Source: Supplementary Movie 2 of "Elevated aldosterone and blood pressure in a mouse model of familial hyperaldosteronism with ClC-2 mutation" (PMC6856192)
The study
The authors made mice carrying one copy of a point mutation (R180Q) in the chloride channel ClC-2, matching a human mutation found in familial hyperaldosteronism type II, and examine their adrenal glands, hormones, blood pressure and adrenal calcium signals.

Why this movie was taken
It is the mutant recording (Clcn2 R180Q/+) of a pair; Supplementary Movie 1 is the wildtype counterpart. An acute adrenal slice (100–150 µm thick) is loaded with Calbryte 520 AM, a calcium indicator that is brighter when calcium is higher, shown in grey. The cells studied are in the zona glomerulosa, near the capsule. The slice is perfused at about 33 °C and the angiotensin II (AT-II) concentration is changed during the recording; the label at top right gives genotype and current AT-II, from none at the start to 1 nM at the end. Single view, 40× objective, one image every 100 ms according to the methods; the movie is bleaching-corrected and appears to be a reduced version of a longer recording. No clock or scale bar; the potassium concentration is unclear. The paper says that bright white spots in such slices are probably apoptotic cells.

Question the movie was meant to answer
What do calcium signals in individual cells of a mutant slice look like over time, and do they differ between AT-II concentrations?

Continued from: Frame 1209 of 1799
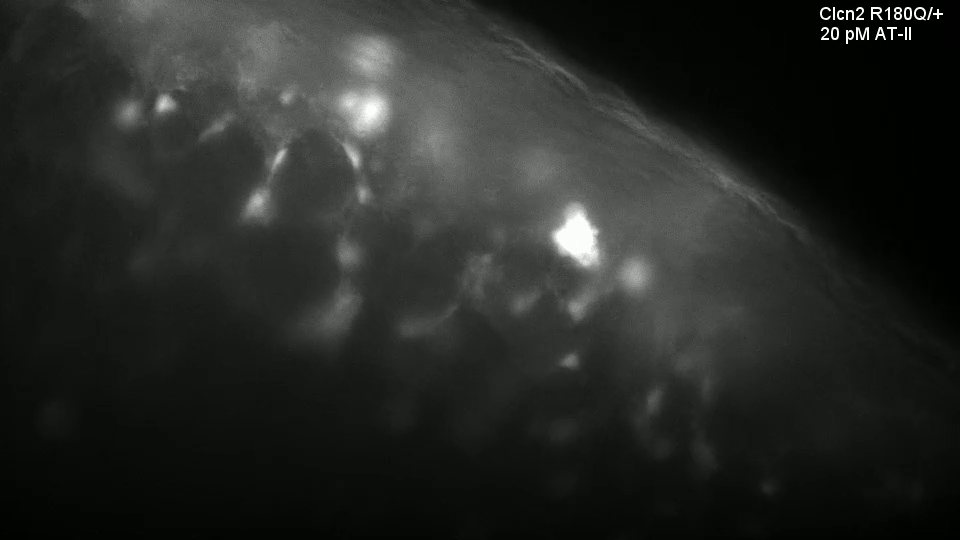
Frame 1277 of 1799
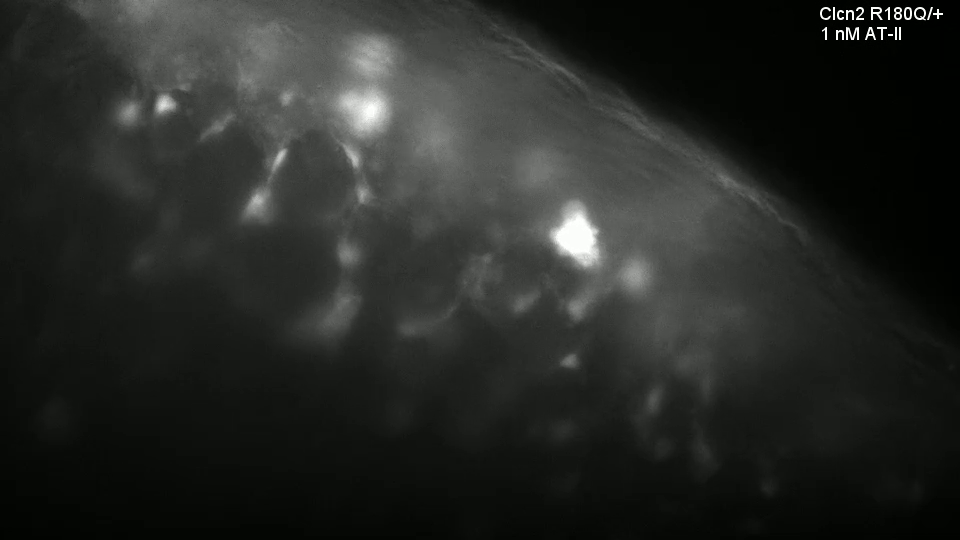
Glomerulosa cells in the profile beside the grainy curved cell fire together just as the slice is switched to 1 nM AT-II. Near the slender curved process one cell-sized spot and at least one fainter patch touching it light within the first frames of the new label (1264), peak at about 1267 and are nearly dark by the end. The capsule and slender cells barely change, so refocusing is an unlikely cause. A brief opening of voltage-gated calcium channels in neighbouring cells would fit, as would Gq-driven store release.

The timing argues against crediting this flash to the new dose: it starts as the label changes, before solution could readily exchange in the chamber and soak into the tissue, unless the label marks arrival at the slice. The same profile also lit as a small group near frame 1174, at 20 pM, so this is probably another of its sparse events. The deeper cell that was active earlier brightens again before the switch (from about 1234). Lasting, repeated firing would be stronger evidence for the dose. The failing cell stays saturated, and the rest of the tissue shows no coordinated rise.

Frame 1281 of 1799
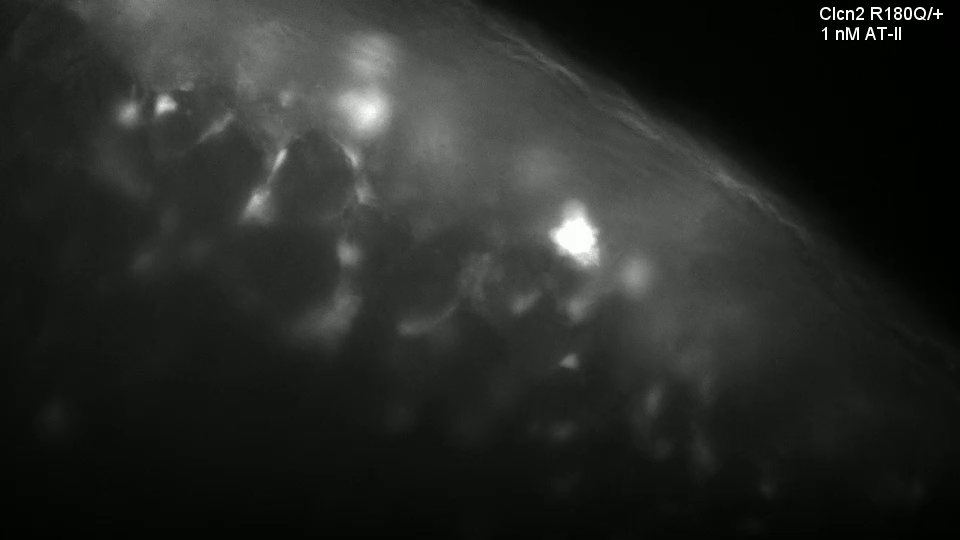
The glomerulosa shows no identifiable response to 1 nM AT-II over these few frames, and the small group of cells that flashed in the profile beside the grainy curved cell does not fire again. That is no evidence against the hormone: this interval is too short to rule out slow, repeated spiking, and the peptide may still be reaching the cells.

The tissue instead makes another small shift through focus. The slender curved process sharpens slightly, as do fine fibres in and beneath the capsule, while soft patches between the large bright pair and the failing cell become fainter. Because the non-excitable capsule changes too, I would not read those patches as falling calcium.

In this plane a faint, thin edge appears along the inner side of the arch-shaped dark profile. It fits my view that stromal or capillary cells wrap glomerulosa clusters. The failing cell stays saturated, so its calcium overload probably persists.

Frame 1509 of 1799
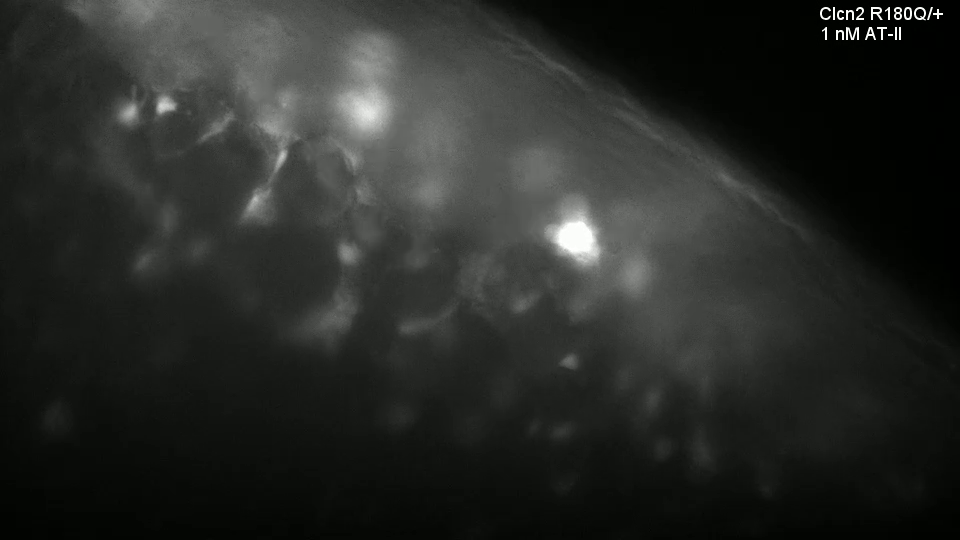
Glomerulosa cells are now spiking widely in 1 nM AT-II. Activity builds over the first hundred or more frames as more cells join, consistent with peptide washing in: cells in the profile beside the grainy curved cell and next to the failing cell fire from about frame 1300, those in the arch mostly from about 1370, and others along the subcapsular band between. I count about 120 rapid, cell-sized upstrokes at some 37 places in these 228 frames, against about 31 in the 660 frames at 20 pM. The capsule does not change in step, so refocusing is unlikely to explain them.

Most active cells fire in bouts: a run of quick flashes, then silence, then another run. The oval cell in the arch is active from about 1372 to 1450, pauses for some 25 frames and starts again; a cell at the capsule-facing edge of the neighbouring profile has a bout of only about 25 frames. In other work, AT-II acts mainly by making such bursts more frequent (PMC7125102). This recurrence confirms, as well as the movie can, that the dark profiles are clusters of glomerulosa cells with low calcium between spikes. The cells do not all fire together, so each probably has its own depolarization-driven entry. A few subcapsular cells also climb to a slowly rising plateau. The timing fits a dose response, but R180Q's contribution needs the wildtype comparison. The failing cell's core stays saturated while its capsule-side lobe dims, perhaps through dye loss or shape change.

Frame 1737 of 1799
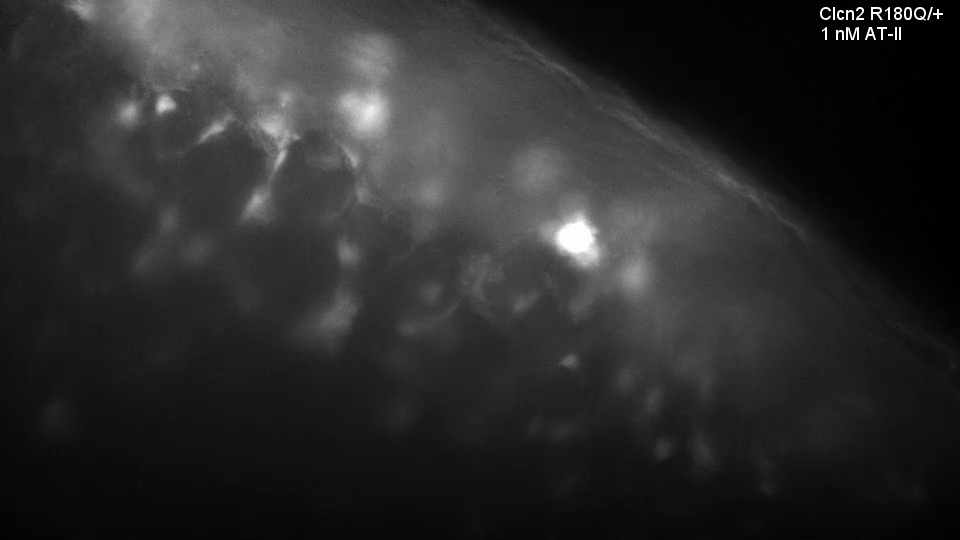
Glomerulosa cells keep firing in bouts in 1 nM AT-II, and neighbouring clusters are active at different times. Under the arch, the oval cell's bout ends near frame 1540, while the patch near the top of the same profile fires until about 1615. Both then stay mostly quiet for over a hundred frames, but another cell at the inner side of the same arch fires repeatedly between about 1590 and 1700. In the profile beside the grainy curved cell, the oval cell has a bout from 1525 to 1603. Several neighbours there light together as part of a ring near 1582, and three cells do so again near 1660, before fading unevenly. By the end the oval cell of that profile is lit and the patch at the top of the arch is just beginning.

The capsule barely changes when these groups light, so these are probably real calcium signals. In other work, glomerulosa cells form rosettes whose members tend to fire in related bursts (PMC7125102). The grouped flashes fit that only in part: most neighbours here overlap no more than chance would give, and one pair in the ring clearly tends to start together. Coupling, if present, is loose.

A gradual late focus drift explains the sharper slender strands; these still do not visibly spike.

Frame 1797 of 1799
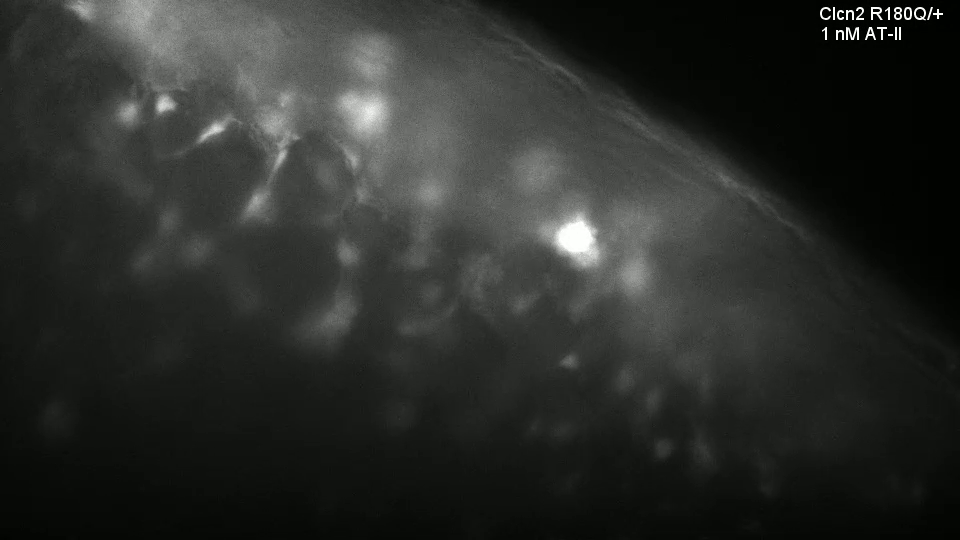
Glomerulosa cells are still spiking in 1 nM AT-II as the recording ends, and members of the same cluster start their bouts at different moments but then overlap. Under the arch, the patch near the top begins first and flashes repeatedly, peaking near frames 1750 and 1759 and weakening only in the last few frames. The oval cell just below it switches on at about 1759 and stays up, fluctuating, to the end. In the profile beside the grainy curved cell, the oval cell lit at the start dims only slightly, while a neighbour closer to the capsule starts a run of flashes at about 1759 and is still firing at the end. The oval cell at the foot of the arch adds a short bout around 1775–1786. The capsule and slender cells barely change, so these shifts are probably calcium signals.

Staggered starts with overlapping bouts suggest that each cell has its own firing cycle, perhaps loosely linked to its neighbours'; strict turn-taking is not seen, and chance overlap could look similar.

The slender cells keep a steady signal, and the failing cell stays saturated. The movie therefore shows almost no rapid spiking without AT-II, isolated spikes and a rare bout at 20 pM, and widespread recurring bouts at 1 nM, although slow peptide wash-in and focus shifts limit that comparison. Whether R180Q raises any of it needs the wildtype recording.

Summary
Glomerulosa cells turn angiotensin II into calcium spikes. In other work, AT1 receptors release stored calcium and reduce potassium conductance, and depolarization opens voltage-gated calcium channels; the oscillations need T-type channels and persist with stores emptied (PMC7125102). R180Q should add depolarizing chloride efflux. Times are frame numbers, because the movie is shortened and has no clock.

Without AT-II (frames 1 to about 602) there were mainly slow local events: a dark-centred subcapsular site flared twice, the second time between a small inner body and a rounded neighbour that peaked in turn (about 223, 256 and 305). One deeper cell had a brief transient (568–580). From frame 463 one cell entered lasting calcium overload, probably failing, and stayed saturated to the end. At 20 pM (about 603–1262) a few cells fired isolated spikes, some repeatedly, and one oval cell flashed at 901 and had a bout at 928–955; a cell beside the failing one rose slowly and partly recovered. At 1 nM (from about 1263) a first group flash came with the label change. From about 1300, more and more cells joined in recurring bouts within dark profiles, probably glomerulosa clusters. Slender, probably stromal or capillary cells did not visibly spike.

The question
Largely yes for this slice. Individual cells give brief, mostly asynchronous flashes, grouped at 1 nM into bouts separated by silence. Rapid cell-sized upstrokes numbered about 6 in the 602 frames without AT-II, 31 in 660 frames at 20 pM (about 22 at eight places after visual check) and 283 in 537 frames at 1 nM. Spikes half as strong as that of the oval cell at frame 901 would have been detected at every dose if in focus. This is one slice with doses in a fixed order; focus shifts (near 436, 586, 682, 718 and 1204) could hide or reveal cells, the low counts include a few non-glomerulosa changes, and very brief spikes may have been missed. The wildtype recording also shows a steep increase at 1 nM. Small tissue movements there spoil a fair count at lower doses, so this pair does not by itself show an R180Q effect.

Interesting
1. Cells in a cluster sometimes flash together (near 1582 and 1660), yet most pairs overlap no more than chance; one of seven within-cluster pairs tested clearly tends to start together. Individual oscillators with loose coupling could explain this. Functional gap junctions are reported to be rare (PMC11775451), and cadherin disruption shortens bursts (PMC7125102). Confidence: low to moderate. Test: trace each cell at full frame rate, compare with time-shifted traces, and disrupt cell adhesion.

2. AT-II seems to recruit cells and bouts rather than strengthen each spike: the oval cell at the foot of the arch reaches a similar height at 20 pM (901, 928) and 1 nM (1525–1570). Confidence: moderate for recruitment, low for equal spike size, from one cell. Test: the same cells across several doses, in random order.

3. The failing cell's lasting overload never visibly starts a calcium wave, although one neighbour flickers (775–829) and then rises slowly (peak near 1050). Dying cells may be poorly coupled, or may stress neighbours weakly through a released signal. Confidence: moderate for the absence of a wave, low for the stress signal. Test: ablate single cells by laser, with and without purinergic blockers, and stain for cell death.

